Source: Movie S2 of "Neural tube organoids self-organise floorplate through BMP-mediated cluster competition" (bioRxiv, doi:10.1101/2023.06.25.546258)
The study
The authors grow neural tube organoids, each from a single mouse embryonic stem cell embedded in Matrigel. An 18-hour pulse of retinoic acid is given from Day 2. They study how the floorplate, a ventral signalling centre, arises in these organoids without a notochord. FOXA2 is a floorplate transcription factor.

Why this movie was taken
It is part of the basic live description of FOXA2 in a retinoic acid-treated organoid, with no other perturbation described. The cells (R1 line) carry a FOXA2-Venus fusion at the endogenous locus (green, reports FOXA2 protein) and H2A-mCherry in all nuclei. Only the green channel is shown here, in one panel; Movie S1 is the merged version. Each frame is a maximum intensity z-projection of a light-sheet stack (3 µm steps), so signals at different depths can overlap. Stacks were taken every 15 min, starting on Day 3, 6 hours after retinoic acid removal; recordings lasted 48-75 hours. The clip has 180 frames (about 45 hours if none were skipped, which is not stated). No clock or scale bar is visible in the frames checked.

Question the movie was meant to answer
How do the level and spatial distribution of FOXA2-Venus in a single organoid behave over time?

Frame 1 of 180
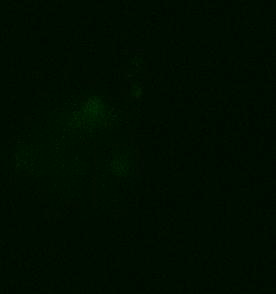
This organoid is a small neuroepithelium, grown from one mouse embryonic stem cell in Matrigel, whose cells normally arrange around a lumen. In the embryo, the notochord secretes Sonic hedgehog, which induces FOXA2 in the overlying midline neural cells. FOXA2 helps turn on Shh there in turn, so the floorplate becomes a signalling centre that patterns ventral progenitors. No notochord is present here. The retinoic acid pulse came from the medium and so carried little positional information, and any localised floorplate must arise through interactions among the cells themselves. Because Venus is fused to endogenous FOXA2, the signal reports protein level, set by both synthesis and loss, in the cells that make it.

Six hours after retinoic acid removal, the organoid holds very little FOXA2. Signal appears only after strong brightening, as a faint haze with a few weak patches, one stronger than the others, so the low level is already uneven. The patches may be early FOXA2-positive cells or small groups, but autofluorescence or dying cells could contribute, and single nuclei are not resolved. With H2A-mCherry not shown, the FOXA2-negative cells and the organoid's edge are invisible. The coming frames will test whether FOXA2 rises in most cells or only some, and whether its pattern holds or is remodelled.

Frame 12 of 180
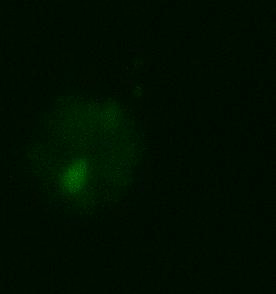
Cells across the organoid are accumulating FOXA2, and one cell or tight pair is pulling far ahead. Over about 2.75 hours, if no frames were skipped, a weak signal spreads through most of the rounded tissue, so induction begins broadly, though unevenly. The leader was barely detectable at first. It emerges about halfway through the interval, then brightens steeply in little more than an hour, while its neighbours rise only slightly. Its compact, elongated shape fits a nucleus or two, as expected for FOXA2.

The strongest early patch, on the opposite side, did not become the leader, so the initial ranking did not predict this one. Such acceleration would fit FOXA2 enhancing its own expression, known from other work, but a dying cell or movement to a better-imaged depth could also contribute.

Two specks outside the tissue, among the earlier patches, stay nearly constant and are probably debris or autofluorescence.

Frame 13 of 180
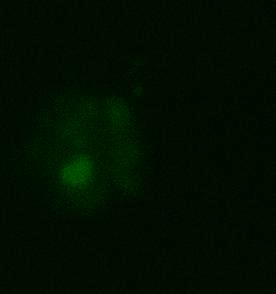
The leading FOXA2-positive cell or pair keeps its lead but changes shape within one interval, about 15 minutes if no frame was skipped. Its signal goes from a narrow oval to a broader, rounder mass displaced slightly toward the organoid's interior, with no clear gain in peak brightness. That is fast for new protein synthesis to explain alone, so existing FOXA2 has probably been rearranged. The nucleus may have turned or moved within the epithelium, or the cell may be rounding for mitosis, when nuclear envelope breakdown can let nuclear protein spread. A second nucleus coming into view alongside the first is also possible. Without the H2A-mCherry channel, and with depths overlapping in projection, these cannot be separated. Two distinct daughters in the next frames would support division.

Elsewhere, the tissue keeps its weak, uneven FOXA2, with no second cell approaching the leader. Small differences among the faint patches are within frame-to-frame flicker.

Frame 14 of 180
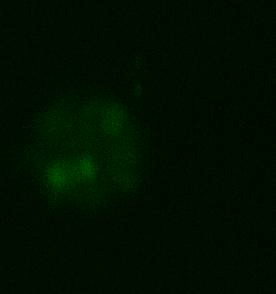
The leading FOXA2-positive cell may have divided. Its single rounded mass has given way to two compact foci, about a quarter of the organoid's width apart and joined by weaker signal. Each is dimmer than the mass before it, as expected if daughters share the existing FOXA2, so the lower peak need not mean protein loss. The sequence of oval, rounded mass and separated pair within about 30 minutes, if no frames were skipped, favours division over a nucleus simply turning. The weak bridge could be FOXA2 still in the cytoplasm after nuclear envelope breakdown, or blur between the foci.

Against this, H2A-mCherry in the merged version shows no condensed plate or paired chromatin at this place, although compact bright nuclear bodies stand out elsewhere. A plate could have fallen between frames, but two neighbouring positive nuclei moving apart remain a serious alternative.

If this is division, the positive group has grown by inheritance, without a second cell being newly induced. One focus lies near the organoid's projected centre and the other about halfway to the edge. Elsewhere FOXA2 stays weak and uneven; the early patch on the opposite side looks slightly better defined, which may be flicker.

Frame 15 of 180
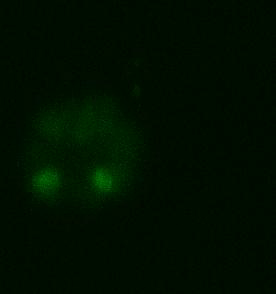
The two FOXA2-positive foci now look like separate interphase nuclei, as two daughters would after completing division. The weak bridge is gone, and each focus is larger, rounder and brighter, with the two nearly matched. Inherited FOXA2 re-entering reforming nuclei could sharpen them this fast, within about 15 minutes if no frame was skipped. It cannot explain the whole gain, because each focus now holds about as much signal as the entire single mass did 30 minutes ago. Continued synthesis at the leader's earlier steep rate, a better-imaged depth, or a second nucleus that was positive on its own must contribute.

The gap between them has nearly doubled, to about 40% of the organoid's width, or almost three nuclear diameters, with the inner focus travelling farther, across the tissue. The specks outside barely move, so this is not drift of the whole field. Daughter nuclei may be moving to new positions in the epithelium, but so wide and fast a separation, with no condensed chromatin in the H2A-mCherry view, keeps two independent positive cells a real possibility.

The patch on the opposite side, sharper last frame, has faded into diffuse signal, so it has not held a high level; movement or flicker may contribute.

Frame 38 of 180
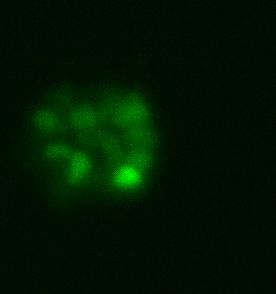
FOXA2 is now accumulating in many of the organoid's cells, so the positive population is growing by new induction, not just by inheritance from the early pair. Over about 5.75 hours, if no frames were skipped, the diffuse haze resolves into at least half a dozen nucleus-sized signals, most clearly in the last two hours. Overlap in projection prevents a firm count.

The presumed sisters, nearly matched at first, have diverged. The inner one, now near the edge, brightens steadily into the strongest nucleus and more than doubles its total signal, while the other elongates and gains little. If they are sisters, equal inheritance did not fix equal levels; differences in autoregulation or local Shh signalling could separate them.

Where the weaker one lay, two foci appear late. The second is a neighbour: a positive nucleus farther along the same flank moves down over about an hour and settles alongside, so no second division is needed. Positive cells remain scattered around dimmer tissue, with no single floorplate domain yet, although signal is strongest on the leader's side.

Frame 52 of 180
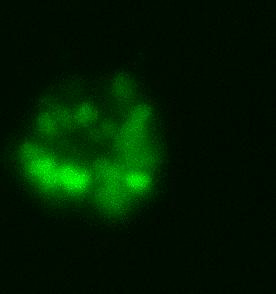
The high-FOXA2 group is widening across one side of the organoid as more cells raise their FOXA2, and some positive cells may be dividing. Over about 3.5 hours, if no frames were skipped, a moderately positive cell opposite the leader brightens, becomes broad and clearly dimmer, then gives way to two narrow, parallel foci that separate. Spreading and dimming followed by a compact pair would fit FOXA2 dispersing through a rounded mitotic cell and returning to two daughter nuclei. However, neither focus holds condensed chromatin of its own in the H2A-mCherry view; a bright body overlying one of them persists for hours and drifts away, so it is more likely a dying nucleus. Division is possible, not established.

The leader moves inward beside its neighbour, and in the last half hour its single mass is replaced by bright foci to either side. A division about nine hours after its presumed birth is a plausible cell cycle, but again no condensed chromatin is seen and one focus overlies a neighbour that was already positive. The adjacent cell also brightens abruptly, too fast for synthesis alone; movement or overlap probably contributes.

Positive cells now border a clearer dim centre, possibly the lumen or FOXA2-low cells. FOXA2-low nuclei also extend beyond the high group, so it does not yet reach the organoid's edge.

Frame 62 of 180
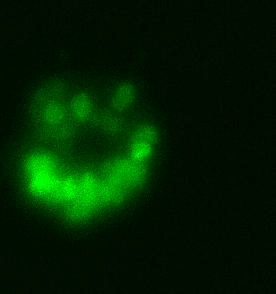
FOXA2-high cells are now forming a continuous arc along one side of the organoid, the first hint of a regional domain rather than scattered positives. Over about 2.5 hours, if no frames were skipped, the moderately positive cells beside the leader's group brighten together, mostly in the last hour. A dim gap between the two groups then closes, probably through movement as well as rising FOXA2. Neighbours rising together would fit local Shh signalling reinforced by FOXA2 autoregulation, but shared timing or overlap in projection could also contribute.

Cells on the opposite side stay separate and weaker, without clear loss, so the asymmetry is growing through unequal gain. The dim centre persists, which makes a lumen more likely.

The presumed daughter away from the leader's group fades into its neighbours' signal within about 45 minutes, which weakens the earlier sister pairing. Another compact, plate-like focus appears nearby and disperses, but the H2A-mCherry view shows no condensed chromatin there and no daughters can be traced. It is more likely a flattened interphase nucleus, briefly well placed or squeezed by neighbours, than a mitosis.

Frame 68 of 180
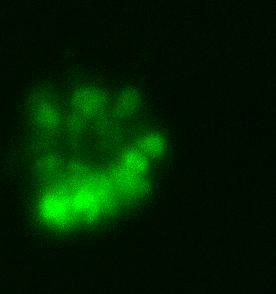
FOXA2-high cells now form a compact, roughly straight band along one side of the organoid, mainly by rearranging. Over about 1.5 hours, if no frames were skipped, the leader's broad mass separates into at least two nuclei, one nearer the centre. The inner one keeps a moderate signal, then drops to a faint patch in the final interval while the outer one becomes rounder and brighter. About 15 minutes is very short for turnover alone to remove so much FOXA2. The inner nucleus may have slid outward over its neighbour, as in interkinetic nuclear migration, or lost its signal by mitotic dispersal or a shift in depth. Condensed H2A-mCherry lies over the outer nucleus as it rounds, so that cell, or one overlapping it, may be near mitosis. Nuclei opposite barely move in that step, which argues against whole-organoid rotation.

At the other end, a compact bright focus expands beside a dimmer nucleus that brightens late. Its chromatin looks no more condensed than its neighbours', so a nucleus relaxing from a squeezed or edge-on shape fits better than mitotic exit, and no division is seen. Cells opposite stay weakly positive, so regional asymmetry persists without clear repression there.

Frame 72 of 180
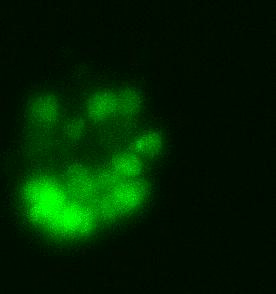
The FOXA2-high region is mainly changing its internal arrangement: its highest levels now sit in a tight group at one end, while the rest of the band curves around the dim centre. Over about an hour, if no frames were skipped, the decisive step takes one interval, when two bright masses replace the leader and its neighbour in new positions. The two may have pivoted around each other, or the inner nucleus that faded earlier may have come back into view. Either route is too fast for synthesis alone, and a return would argue that the earlier fading was movement rather than FOXA2 loss.

The two masses then press together, while the next nucleus along moves away and looks dimmer. The stretch between the ends resolves into moderate nuclei, partly because overlap has eased. A small outer focus appears for a single frame, too briefly to interpret.

On the opposite side, two weaker nuclei move together without clearly losing FOXA2, so there is still no sign of repression there.

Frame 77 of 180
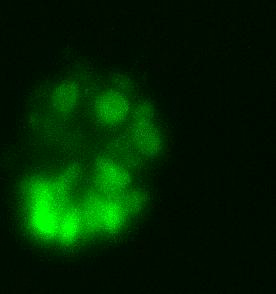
The FOXA2-high cells stay on one side, but their nuclei are taking up separate, radially stretched positions, as in a pseudostratified epithelium around a lumen. Over about 1.25 hours, if no frames were skipped, the two pressed-together masses narrow into elongated nuclei pointing from the outer edge toward the dim centre. A moderate nucleus farther along the band probably shifts along the edge toward them and elongates too. Its brief late brightening could be a better-imaged depth, not FOXA2 gain.

On the opposite side, a faint nucleus near the centre stretches outward and merges with its neighbour's signal, which fits interkinetic migration after an inner position. Several nuclei there and along the flank shift in the same rotational sense while the brightest group holds its place, so the organoid is not turning as a rigid body.

The flank nucleus nearest the band's end dims over several frames, and the opposite cells look slightly weaker. This is a first hint of FOXA2 loss outside the domain, but nuclear enlargement or depth could explain it.

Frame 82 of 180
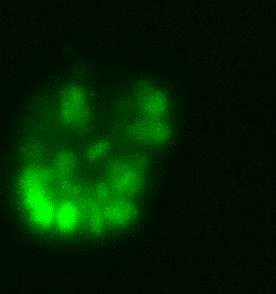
FOXA2-positive cells opposite the high-level domain keep their FOXA2, and one may be dividing, so that side is not clearly shutting FOXA2 down. Over about 1.25 hours, if no frames were skipped, its large round nucleus dims and broadens, then becomes a smaller, sharper focus nearer the dim centre. In the next interval two compact foci replace it, farther outward, and then separate along the tissue. The broad, dim stage would fit FOXA2 dispersing after nuclear envelope breakdown beside a lumen. However, neither focus holds condensed chromatin in the H2A-mCherry view, and their outward jump of about a nuclear diameter in 15 minutes leaves room for neighbouring nuclei coming into view. If this was a mitosis, the earlier slight weakening there may partly have been pre-mitotic enlargement, not FOXA2 loss.

In the last frame, a narrow bar appears at the dim centre. It resembles a metaphase plate in shape, but its H2A-mCherry is only slightly above its surroundings, so it is more likely a thin nucleus seen edge-on.

The two FOXA2-highest nuclei press together along the edge, then separate while staying brightest, so the peak survives rearrangement. The nucleus that brightened farther along the band quickly returns to a moderate level, favouring a depth effect over FOXA2 gain.

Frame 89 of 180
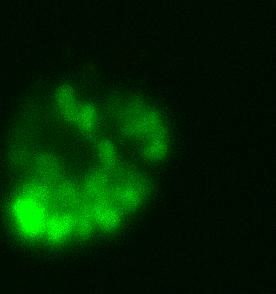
The FOXA2-high domain keeps its side while its peak narrows from two nuclei toward one mass. Over about 1.75 hours, if no frames were skipped, the outer elongated signal becomes compact and stays brightest. Its equally bright neighbour is squeezed against it, flattens, then falls to a more moderate level. Part of that fall comes in the last interval, too fast for FOXA2 turnover alone, so overlap or a shift in depth probably contributes. Farther along the band, diffuse signal resolves into rounded nuclei without approaching that peak.

The narrow body at the dim centre turns and lengthens but remains single throughout, with unremarkable H2A-mCherry, as an elongated interphase nucleus or a newborn daughter would.

On the opposite side, one broad signal resolves into two adjoining nuclei with no compact mitotic stage visible, which favours overlap easing over division. FOXA2 persists there at an unchanged moderate level. The dim centre widens as surrounding nuclei move apart, consistent with lumen expansion, though FOXA2-negative cells could occupy it.

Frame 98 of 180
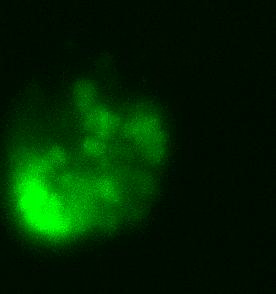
The FOXA2-high domain is widening from a compact peak into a crescent along one side of the organoid, while much of the neighbouring band dims. Over about 2.25 hours, if no frames were skipped, the moderate neighbour joins the peak within half an hour, and strong signal then extends both ways along the edge, briefly hooking inward before merging. The peak's narrowing to one mass, described last time, was therefore transient, probably from overlap or depth. Moving nuclei and rising FOXA2 in neighbours, perhaps through Shh and autoregulation, could both widen the domain; saturation hides differences within it, and blur may enlarge it.

Farther along, a rounded outer nucleus sharpens for one frame, broadens and fades into haze. This is the clearest sign yet of FOXA2 falling beside the domain, though nuclei could have moved into the crescent or to another depth.

Opposite cells remain moderately positive and regroup. The narrow body by the dim centre shortens and joins their inner edge without a resolved division.

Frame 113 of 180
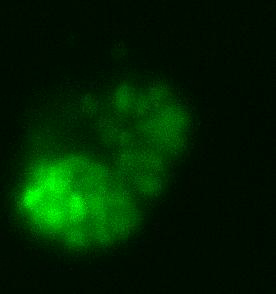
The FOXA2-high domain is turning from a narrow crescent into a rounded cluster of several cells, while the cells opposite begin to lose FOXA2. Over about 3.75 hours, if no frames were skipped, the crescent compacts, partly resolves into nuclei, then fuses into a bright mass with an inward extension. In the last half hour this breaks into separate foci, a compact one toward the interior and another at the outer edge. The peak falls too quickly for FOXA2 turnover alone, so easing overlap, nuclear movement or depth probably explains most of it. The inner focus could be a nucleus approaching division, but no daughters are traceable.

Moderately positive nuclei again adjoin the domain, so the dimming beside it noted last time was probably largely movement or depth.

Opposite cells spread outward as the whole organoid enlarges, by about a fifth in projected area. Their mean FOXA2 falls by about a quarter, starting while the main mass is still saturated. H2A-mCherry in the same region does not fall, so neither a general loss of brightness nor greater depth explains it, and a real decline in FOXA2 is likely.

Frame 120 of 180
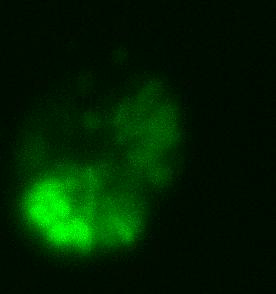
The FOXA2-high cells regain their bright, compact domain as the opposite cells keep weakening, so the contrast across the organoid sharpens. Over about 1.75 hours, if no frames were skipped, the scattered foci rejoin within half an hour into a strong crescent along the outer edge, then resolve into a large rounded mass and a smaller one beside it. So rapid a recovery confirms that the earlier fall in peak signal was not lasting FOXA2 loss. The inner focus suspected of approaching division instead elongates and merges with its neighbours toward the edge, which favours nuclear migration.

The crescent briefly curves around a small dim pocket, perhaps a FOXA2-low cell or apical space. Inner-edge signal brightens for one frame, too briefly to establish mitosis or induction. Farther along the edge, a moderate nucleus sharpens abruptly but never joins the peak.

Opposite cells lose their distinct brighter nucleus and fade gradually into haze, by about a sixth on average. H2A-mCherry there stays steady, so falling FOXA2, not greater depth, is the likely cause.

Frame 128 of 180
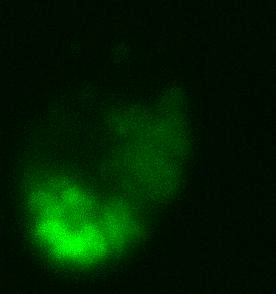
The FOXA2-high domain stays on its side while its cells spread from a rounded cluster into a crescent along the outer edge, and the cells opposite keep losing FOXA2. Over about two hours, if no frames were skipped, the large mass lengthens within one interval. The strongest signal then settles farther along the edge, leaving moderate nuclei at the old end. Nuclear movement and easing overlap explain this better than rapid FOXA2 gain and loss.

At that weaker end, an oval nucleus rounds up beside the dim centre, and two compact foci of similar brightness appear about 15 minutes later. An apical division is possible, but only one focus lies near condensed H2A-mCherry, in a row of bright bodies that persists for over an hour, so two neighbouring nuclei are at least as likely. The outer one then blurs while the inner one stays distinct.

The dim pocket noted last time recurs, enclosed by positive nuclei. Its persistent moderate haze fits FOXA2-lower cells or overlapping signal at least as well as a separate lumen.

Opposite cells spread outward as an almost uniform weak haze whose mean signal falls by more than a quarter, while H2A-mCherry there is unchanged. With the domain's peak steady, the contrast is still deepening.

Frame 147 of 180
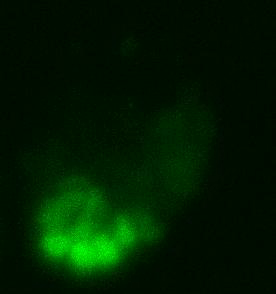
The organoid keeps sharpening its FOXA2 contrast, mainly because the opposite cells are losing signal. Over about 4.75 hours, if no frames were skipped, their haze fades gradually to about 40% of its level, thins and shifts outward, leaving a wider dim region between them and the domain. Moderately positive nuclei within the domain stay visible, and H2A-mCherry among the opposite cells is unchanged, so neither general dimming nor depth explains the loss. Halving takes about 3.5 hours, while the organoid enlarges by only about a sixth in projected area. Dilution by growth and division is therefore too slow to account for it; FOXA2 turnover must be outpacing synthesis. Inhibition from the domain is possible but untested here.

The domain keeps its side while its nuclei rearrange, with a slightly lower peak and a smaller brightest area. The outer crescent ends as a row of at least three or four bright nuclei, with moderate ones toward the interior. Highest FOXA2 along the outer edge could reflect basal nuclear positions or overlap, not a separate cell type.

The distinct inner nucleus weakens and blends with its neighbours. The dim pocket fills within 45 minutes, and a differently shaped gap appears later, which argues against a stable second lumen.

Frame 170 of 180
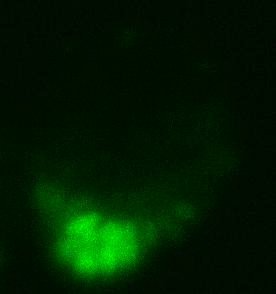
The organoid is resolving into a single compact FOXA2-high domain, as cells elsewhere keep losing signal. Over about 5.75 hours, if no frames were skipped, the opposite cells fade by another half, almost to background. They dim in place or slightly outward rather than travelling toward the domain, so sorting into it is unlikely to explain their loss. Their H2A-mCherry hardly changes, so these nuclei are still there and have lost FOXA2 protein. Any inhibition from the domain remains a guess.

The organoid meanwhile grows by more than a quarter in projected area, nearly all of it FOXA2-low, so the domain becomes a smaller share of the tissue. The domain holds its side without a clear rise in peak level. Its outer row opens into three masses, the middle one stretched radially, then packs within about an hour into a rounded cluster; after further reshuffling it ends as at least four bright nuclei. Migrating nuclei and overlap explain these rapid shape changes; division may add cells, but none is resolved.

Moderate cells flanking the cluster remain distinct for hours, then weaken on the side away from the opposite tissue. The final signal tapers along both edges, suggesting graded FOXA2 at the domain's borders.

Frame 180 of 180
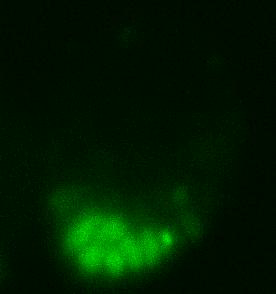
The organoid ends with one compact FOXA2-high domain on the side it has held for many hours, while FOXA2 elsewhere stays near background apart from weak flanking cells. Over about 2.5 hours, if no frames were skipped, its packed mass loosens along the outer edge into at least six rounded nuclei. Their more even, slightly lower signal probably reflects less overlap rather than FOXA2 loss. The positive cells now cover only about 15% of the projected organoid, which is still enlarging around them.

At one end, a very bright, compact focus appears within about 15 minutes and persists to the end at the outer edge, smaller and flickering, without resolving into daughters. H2A-mCherry is not concentrated in it, which argues against both a mitotic figure and a condensed, dying nucleus. A FOXA2-rich fragment from a damaged cell, or autofluorescent debris, remains possible.

Faint neighbours on both flanks stay distinct without joining the peak, so the border now looks more like a step than the gradual taper suggested earlier. Overall, broad, uneven induction gave way to one domain through local gain and loss elsewhere; the movie alone cannot show whether the domain inhibits other cells.

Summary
In this neural tube organoid, FOXA2 is first induced broadly, then becomes restricted to one high-level domain without a notochord. Times assume no skipped frames. At the start, cells hold barely detectable, uneven FOXA2. By about 3 h one cell leads and may divide. By 9 h at least half a dozen nuclei are positive and scattered, so new induction dominates. From about 15 h, high-level cells form an arc on one side, and by 19 h the asymmetry is strong, although opposite cells remain moderately positive. Nuclei keep rearranging, with shapes that fit a pseudostratified epithelium around a lumen. Opposite cells hold their level until about 25 h, then decline steadily and are near background by 42 h. H2A-mCherry, visible in the merged version of the same organoid, does not fall among them, so the nuclei remain while FOXA2 is lost. The organoid's projected area more than triples overall, mostly after 24 h. At 45 h one compact cluster of at least six bright nuclei remains. In other systems, FOXA2 and Shh reinforce each other; that feedback probably sustains the domain, while inhibition or weaker support elsewhere could explain the loss, but neither is tested here.

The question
FOXA2-Venus rises from a faint, uneven haze (frame 1) to scattered positive nuclei (frame 38). It then becomes strongly polarised, high on one side and moderate opposite (frame 77), with clear signal over about 70% of the projected organoid (frame 82). The opposite signal declines (from about frame 103) until one domain remains, covering about 15% (frame 180). Level and distribution therefore change in two phases: broad gain, then local maintenance with loss elsewhere. The movie answers this clearly for the overall pattern in this organoid, but only partly for levels in individual cells. Saturation and overlapping depths prevent cell counts and reliable tracking. The slightly lower final peak may reflect less overlap or greater depth.

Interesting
First, two nuclei that may be sisters match in FOXA2 at frame 15, then differ about twofold by frame 38. Local signalling or noisy autoregulation may override inheritance. Confidence is low: no condensed chromatin marks the division, and together the pair holds nearly twice the signal of the mass before it. Lineage tracking in unprojected stacks with H2A-mCherry, with and without Smoothened inhibition, would test it.

Second, cells opposite the domain lose FOXA2 in place after hours of moderate expression. Between frames 128 and 147 their signal halves in about 3.5 h, faster than growth could dilute it, so synthesis must have fallen or degradation risen. This suggests reversible commitment rather than sorting. Confidence is moderate to high for the loss and low for its cause. Ablating the domain would show whether those cells then recover FOXA2, and a translation block would measure the protein's lifetime.

Third, the domain does not keep pace with the organoid. From frame 147 to 180 its brightest area grows by only about 13% while the whole organoid grows by nearly 40%. Low proliferation is reported for the embryonic floorplate, where FOXA2 restrains mTOR signalling (PMC6773814), and could act here. Confidence is low to moderate, since the domain is seen only in projection and cells may leave it by losing FOXA2. Counting divisions inside and outside the domain in unprojected stacks would test it.

